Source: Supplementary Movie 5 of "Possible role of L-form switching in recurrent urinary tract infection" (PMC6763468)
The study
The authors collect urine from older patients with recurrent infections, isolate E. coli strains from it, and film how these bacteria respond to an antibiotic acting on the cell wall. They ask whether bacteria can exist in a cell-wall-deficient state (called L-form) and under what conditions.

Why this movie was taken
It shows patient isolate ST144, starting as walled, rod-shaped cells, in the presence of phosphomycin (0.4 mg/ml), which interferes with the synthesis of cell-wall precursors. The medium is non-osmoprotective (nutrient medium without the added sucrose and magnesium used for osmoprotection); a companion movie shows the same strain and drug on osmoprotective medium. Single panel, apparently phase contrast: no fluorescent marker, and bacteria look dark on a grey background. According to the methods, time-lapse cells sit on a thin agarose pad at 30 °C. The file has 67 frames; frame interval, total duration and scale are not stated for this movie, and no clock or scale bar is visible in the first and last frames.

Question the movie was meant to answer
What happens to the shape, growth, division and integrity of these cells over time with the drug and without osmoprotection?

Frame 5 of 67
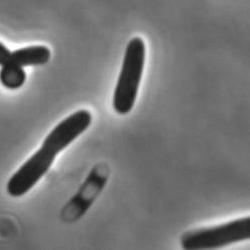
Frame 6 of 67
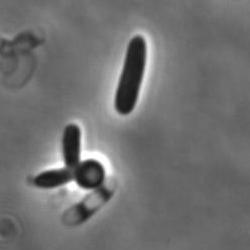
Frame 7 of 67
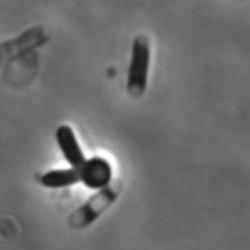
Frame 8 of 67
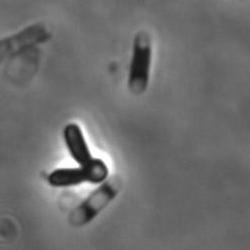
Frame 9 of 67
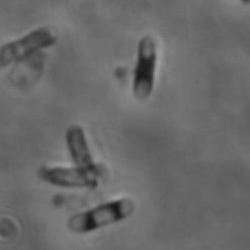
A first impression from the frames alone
Two dense bodies outlast lysis inside one sacculus and become rounded. Seen: after the abrupt loss of contrast in frame 5, two phase-dense bodies with a pale gap between them stay dark to frame 67. They change from narrow bands with concave edges into broad, convex bodies, while the released vesicles are pale throughout and the separate rod's similar core is gone by frame 12. Inference: each may be cytoplasm sealed in its own inner membrane, protected inside the leaky outer envelope and so shielded from the burst that ended the exposed spheres. If so, this is the best candidate here for a surviving wall-deficient state, although neither body divides. Precipitated or cross-linked dead cytoplasm is the simpler alternative, and part of the enlargement changes when the ghost turns, so viewing angle contributes.

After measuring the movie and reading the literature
Dense leftovers persist inside burst bacterial shells
In one burst bacterium, two dark lumps stay in the empty shell, round up and fade without clear growth; the other three burst cells in the movie also show dark material, so the lumps look more like settling remains than protected survivors, though no test of life was possible.

The decisive tests for survival (membrane potential, membrane integrity, inner-membrane label, wash-out) cannot be run here, so what follows concerns shape and darkness only.

When fosfomycin stops wall synthesis without osmotic support, E. coli bursts. In 1 of 4 burst cells in this field, the rod collapses between frames 4 and 5 into two dark bands with a pale oval between them and pale poles. Both bodies remain to frame 67, about 26 px apart. Their concave edges become convex: solidity rises from 0.84 and 0.76 to 0.96 and 0.94. Much of this precedes the ghost's turn at frames 22-23, so it is not only viewing angle.

Enlargement is less secure. The lower body's area follows the ghost's bearing (r=0.91) and shrinks when the ghost turns back, while its partner broadens. At matched bearing the bodies end 12% and 29% larger, but not at the strictest threshold. Peak darkness falls from 83 to 64 and 51. Summed darkness is 24.5k at the start, 27.9k in the middle and 22.9k at the end, around a quarter of the intact cell.

The first reader's contrast with other cells fails. The separate rod shows a compact dark body from frame 17 until it leaves the field. A dark body appears in the pale Y-shaped ghost from frame 19, and the upper-left ghost keeps lobed dark matter to frame 66. Dark material is thus in 4 of 4 ghosts, discrete and long-lived in 2 of 4. A looser match occurs in 1 of 5 other movies; the two-band form in none.

The best account (75%) is residual cytoplasm relaxing and fading. Evidence against it: the bands start almost as dark as live cytoplasm, hold more material than the other remnants, and thicken as they fade, which would fit a sealed compartment swelling and leaking (20%). Living survivors are unlikely (3%): 0 of 2 bodies grow or divide. The squeezing of bands by pale compartments, the presence of a membrane and death are all inferred.

The paper says only that ST144 gave similar results; Fig. 4 and the supplementary text do not report these bodies. The nearest published case is cytoplasmic condensation before lysis under other antibiotics (PMC8055701). Left as new is one cell's dense bodies outlasting lysis under fosfomycin.

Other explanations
1. Two portions of cytoplasm sealed in inner membrane, not growing, slowly swelling and leaking: about 20%. For: initial darkness, smooth convex outline, thickening with fading. Against: dark bodies also in exposed or fragmented ghosts; no halo like that of live cells. Needs a membrane label; not available.
2. Living, wall-deficient survivors shielded by the outer envelope: about 3%. For: they stay dark. Against: 0 of 2 grow or divide, both fade; ST144 L-forms in osmoprotective Movie 4 change shape and enlarge. Lack of growth does not prove death, and no regrowth test exists.
3. Purely optical (turning, focus, display): about 2% for the whole finding. It accounts for most of the swings in A's area (r=0.91) but not for the early rounding or the matched-bearing differences. Roll about the long axis was not measurable and may contribute to the latter.

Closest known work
Nearest: PMC8055701 (opened). E. coli under kanamycin or ciprofloxacin shows discrete phase-light regions between darkening phase-dark regions; labels show a retracted inner membrane; most such cells later become entirely phase-light. Same: banded look and loss of contents. Differs: it precedes final lysis, and no ampicillin-treated cell showed it; here the bands appear with lysis under fosfomycin and outlast it. What is left as new is only that one ST144 ghost kept two dense bodies that rounded and faded after lysis.
PMC7991099 (opened): living, osmoprotected E. coli L-forms; after drug removal, cytoplasm can divide into small ovoid portions inside one intact outer membrane. Same: several portions in one envelope. Differs: alive and not lysed.
PMC8372035 (opened): beta-lactam bulging and lysis; the passages read do not describe dense remnants.
PMC5711933 (opened): aggregation of ribosomes and other contents in peptide-killed E. coli; a different agent, electron microscopy.
PMC4834629 (abstract only): explosive lysis and vesicle formation in Pseudomonas; bears only on the pale vesicles.

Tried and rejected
Growth of the bodies: not supported, summed depth ends 6% lower and A's area follows bearing; the transient +14% and the residual upward trend of area after fitting bearing (A+B +1.8 px per frame) go the other way. Viewing angle as sole cause: rejected on early rounding and matched bearing, with roll unmeasured. Focus or lamp drift as cause of fading: stuck debris falls from 45 to 36-38 early and then wavers between 31 and 38, without a comparable late fall; it is itself out of focus, so a weak control. Uniqueness to an intact shell: rejected, dark material in 4 of 4 ghosts. Threshold 25 merged the bodies and was discarded; at 48 late area gain is absent. No repeated frames by frame differences.

